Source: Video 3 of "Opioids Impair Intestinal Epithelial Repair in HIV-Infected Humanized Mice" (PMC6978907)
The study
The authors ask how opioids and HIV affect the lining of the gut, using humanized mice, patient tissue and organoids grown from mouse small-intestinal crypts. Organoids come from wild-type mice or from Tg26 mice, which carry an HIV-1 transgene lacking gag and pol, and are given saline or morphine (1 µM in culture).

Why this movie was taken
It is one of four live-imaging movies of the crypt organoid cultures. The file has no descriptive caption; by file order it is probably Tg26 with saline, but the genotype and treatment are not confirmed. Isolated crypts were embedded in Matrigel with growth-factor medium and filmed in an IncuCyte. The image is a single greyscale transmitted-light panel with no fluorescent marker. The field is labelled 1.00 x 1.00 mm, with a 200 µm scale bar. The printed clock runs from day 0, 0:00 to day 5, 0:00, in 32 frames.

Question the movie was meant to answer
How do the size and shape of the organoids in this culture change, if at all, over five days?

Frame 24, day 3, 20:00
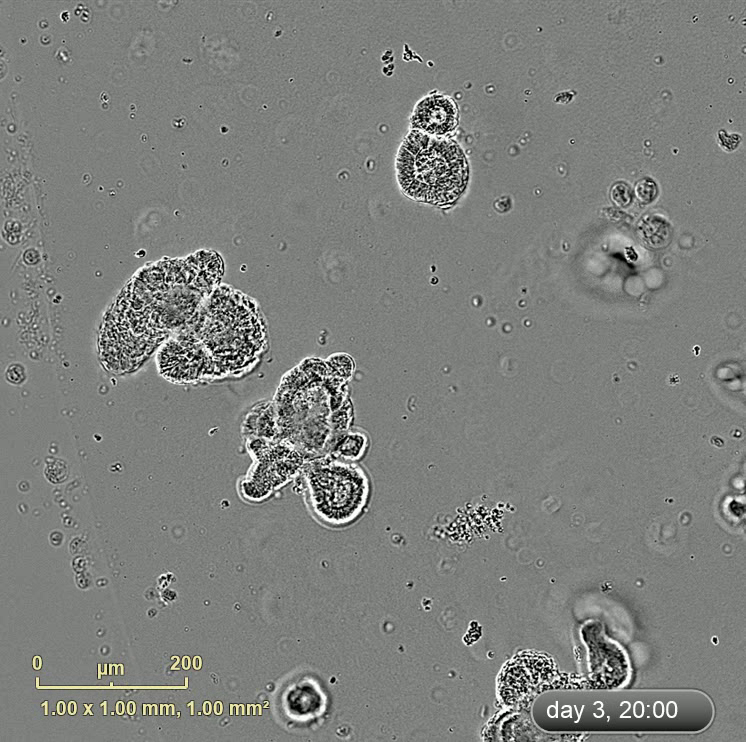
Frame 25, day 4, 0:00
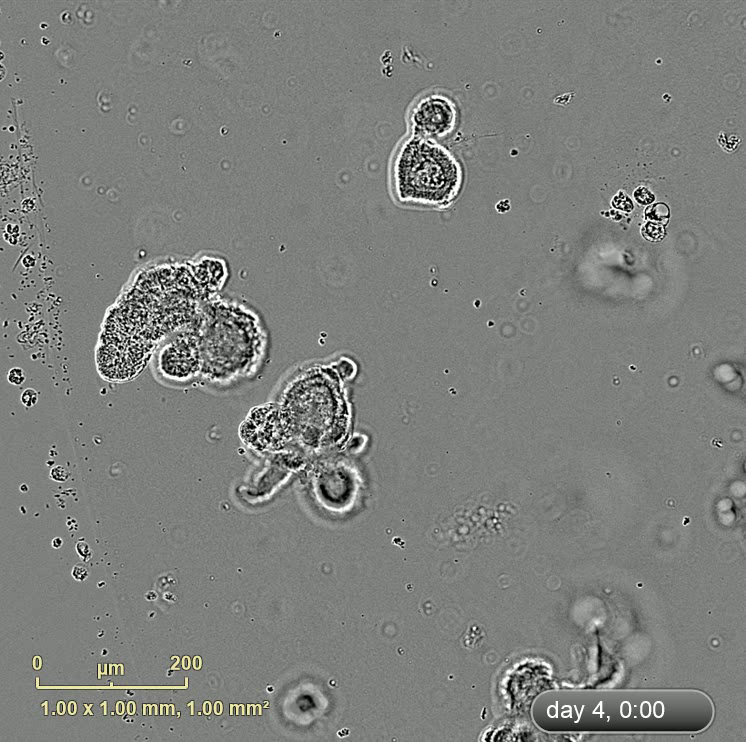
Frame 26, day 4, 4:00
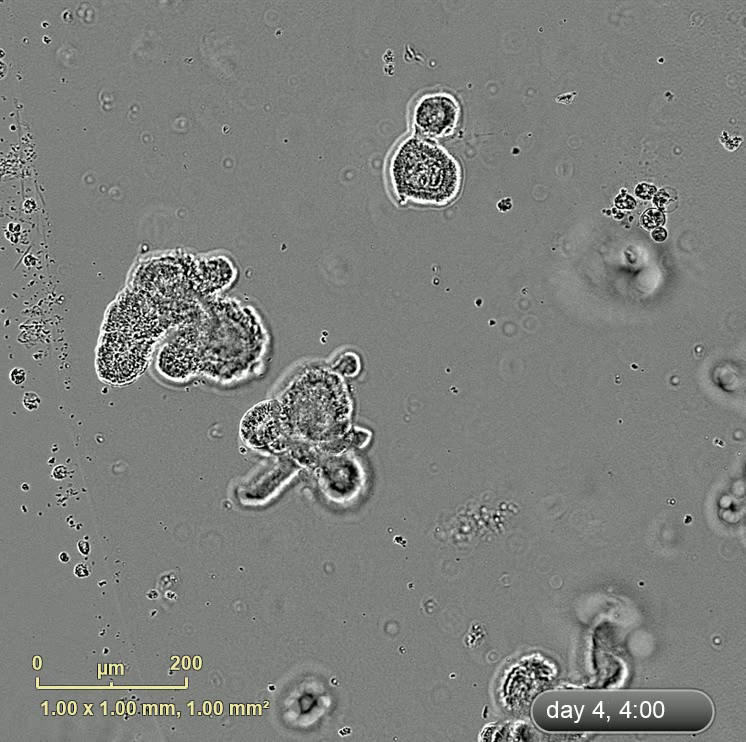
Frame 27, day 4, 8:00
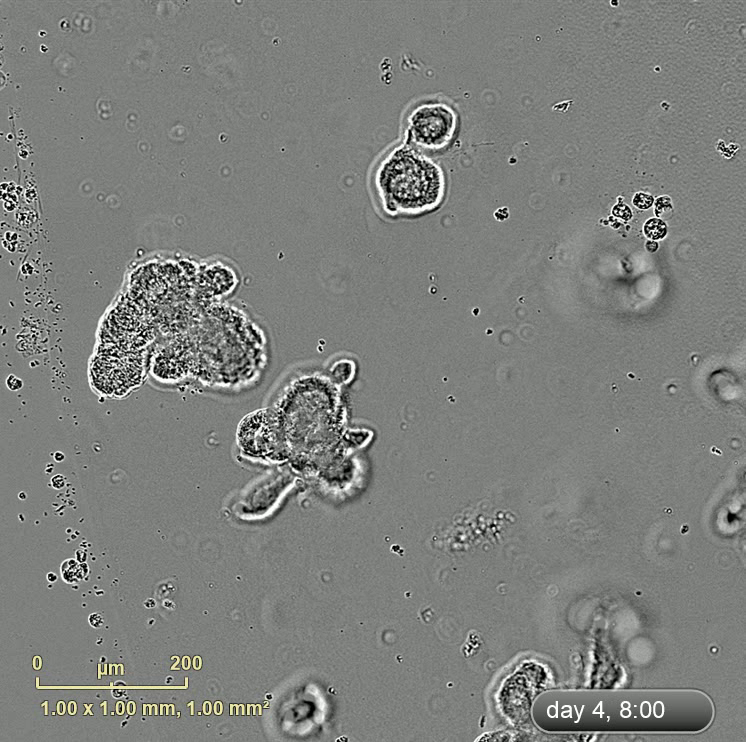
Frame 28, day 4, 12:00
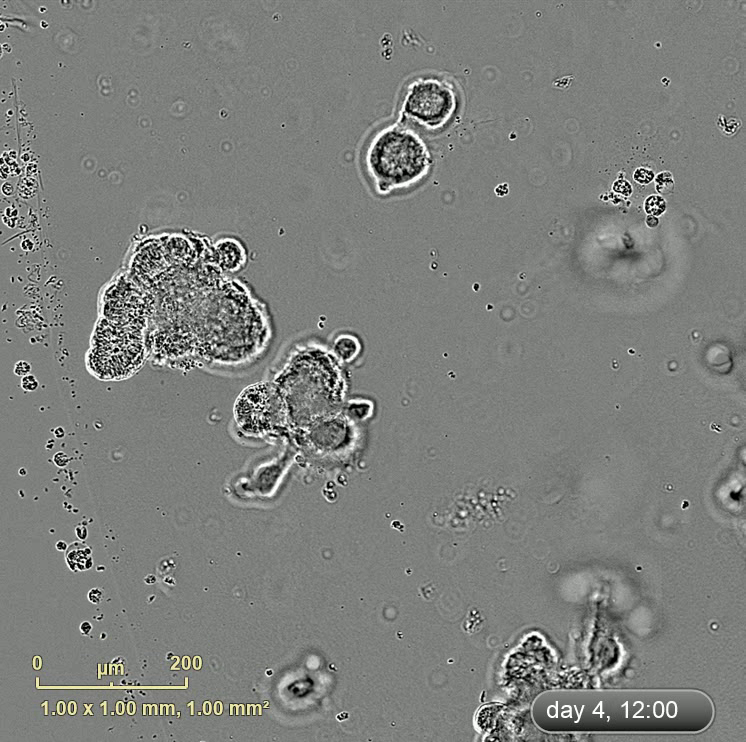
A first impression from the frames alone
The main body crawls away from an anchored lobe, drawing the neck into a tether. Seen: from day 4, 0:00 the lobe hardly moves, while the body shifts sideways by roughly 50 µm, mostly between day 4, 4:00 and 12:00. The broad neck becomes a thin strand. The shift is in the same general direction the whole organoid migrated before budding. A pointed tip persists on the body's side opposite the lobe. Known: crypt fission and organoid splitting are usually ascribed to bud growth and constriction. Inference: here resumed migration, not constriction alone, may pull one organoid into two, with the tip as a matrix anchor or leading protrusion. Tension relaxing in the neck or rotation of a dumbbell could produce the same view.

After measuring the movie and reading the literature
Gut organoid drifts past its bud, thinning neck
In one of the four necked gut organoids looked at closely, a body that had been creeping through its gel since early in the movie swung past its slower-moving bud while the bridge between them thinned to a strand; whether the movement caused the thinning was not tested.

What is untested comes first. No force, recoil, depth or fast imaging exists here, so whether movement thins the neck cannot be decided. The case is 1 of 4 necked organoids that I viewed closely, and the other three go against a general rule: in this movie another linked lobe is pulled back into its parent, in Video 1 a stretched waist fills in, and in Video 4 necked buds stay attached. Video 2 shows no clear case.

The motion itself is real. The stage jitters, but debris beside the organoid gives a stable reference, and five specks around it hold still to 1-2 pixels on day 4; matching failed right beside the neck. From day 4, 0:00 to day 5, 0:00 the body travels 53.5 µm and the bud 16.1 µm; 34 µm of the body's travel falls between 4:00 and 12:00. In the same interval the neck changes from a broad bridge to a one-sided strand, and it is not resolved at the end. Whether it has parted or is hidden by the halo cannot be told.

Two parts of the first reading change. Migration did not resume; the front advances nearly linearly, about 1.8 µm/h, from the first day, growth included. The day 4 burst is mainly the rear moving up, about 5 µm/h against 1.5 before. And the body does not simply back away: about 49 µm of its travel lies across the line joining the two parts and only about 21 µm along it, so it swings round the bud while the rim gap rises unevenly from 3 to 18 µm. The tip is neither a fixed anchor nor at the front; it moves about 23 µm in the burst.

Several measurements favour other causes. The waist existed before the burst, the bud swells while the body shrinks, and the front slows to 1.0 µm/h late on while the gap reaches its maximum. Tension and lumen-volume changes are the accepted account of necks (PMC11999871, abstract). I lean, at about 45%, to migration contributing to a neck already constricting.

The paper uses the videos for growth only. Figure 5A labels this field Tg26 saline and crops away most of the bud. No HIV or opioid effect can be drawn. The nearest paper I opened reports chicken intestinal organoids migrating through Matrigel, about ten times faster; mouse pancreas clusters also migrate. What is left as new is one budded organoid leaving its bud behind as it drifts.

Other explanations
1. Constriction and rounding of an already necked bud (about 38%). For: waist present by frames 21-25; lobe 56 to 73 µm, body 86 to 75 µm; tension and lumen-volume changes are the standard account (PMC11999871, abstract only). Against: does not explain about 49 µm of transverse travel or days of earlier drift.
2. In-plane swing about the lobe with no pull (about 13%). For: axis turns 25° in frames 25-31; the transverse part dominates. Against: centre distance grows by about 18 µm, though body shrinkage and lobe growth complicate the rim gap.
3. Tilt of a dumbbell in depth (about 3%). For: single-plane light, focus changes between frames, no depth data. Against: tilt alone would need about 54 µm of depth difference at frame 25, yet both parts are textured and similarly focused; the body also translates against fixed debris.
4. Stage drift or bulk gel flow (about 1%). Specks exclude it, except for gel directly at the neck, where matching failed.
5. Rear detachment: the body's rear adhesion fails and the rear snaps forward. For: trailing-edge burst. Compatible with the lead explanation and not separable at 4 h intervals.

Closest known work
Nearest opened: PMC6514079, chicken embryo intestinal organoids in Matrigel; about 10% migrate at 10-20 µm/h, most others rotate, and they fuse. Same: whole intestinal organoids move through Matrigel. Differs: about ten times faster, early in culture, chicken tissue with myofibroblasts. Left as possibly new: a budded mouse organoid still translating on day 4 with its bud left behind and the neck lost, 1 case.
PMC7903752 (opened in passages): mouse pancreas and human cholangiocarcinoma organoids; a cluster migrates about 250 µm at 10 µm/h before organoid formation; rotation, fusion, "budding", rupture of duct-like structures in the lumen. Differs: migration precedes the sphere; no bud left behind in the passages read.
PMC11999871 (abstract only): bulged versus budded crypts set by tension and lumen volume; no translation.
PMC4922642, PMC11670417 (abstracts only): crypt fission, not separation by motion.
PMC10903482 (abstract only): mammary organoid collective migration and alveolar rotation.

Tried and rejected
Whole-field phase correlation for drift gave inconsistent shifts when focus changed; replaced by matching a debris speck. Watershed masks merged halo and debris and mislaid the boundary at frame 28; replaced by circle fits. Circle fits are poor at frames 23-24, and gaps at 21-22 (8-9 µm) come from an elongated body, so neither is used. Automatic neck width before frame 25 measures shoulders, not a neck. Matching the strand and near-neck debris gave low correlation, so the strand as a migration track is only visual. Tip as fixed anchor: tested and rejected. "Resumed" migration: tested and replaced by continuous advance. Not run: migration speed of necked organoids in the other movies.

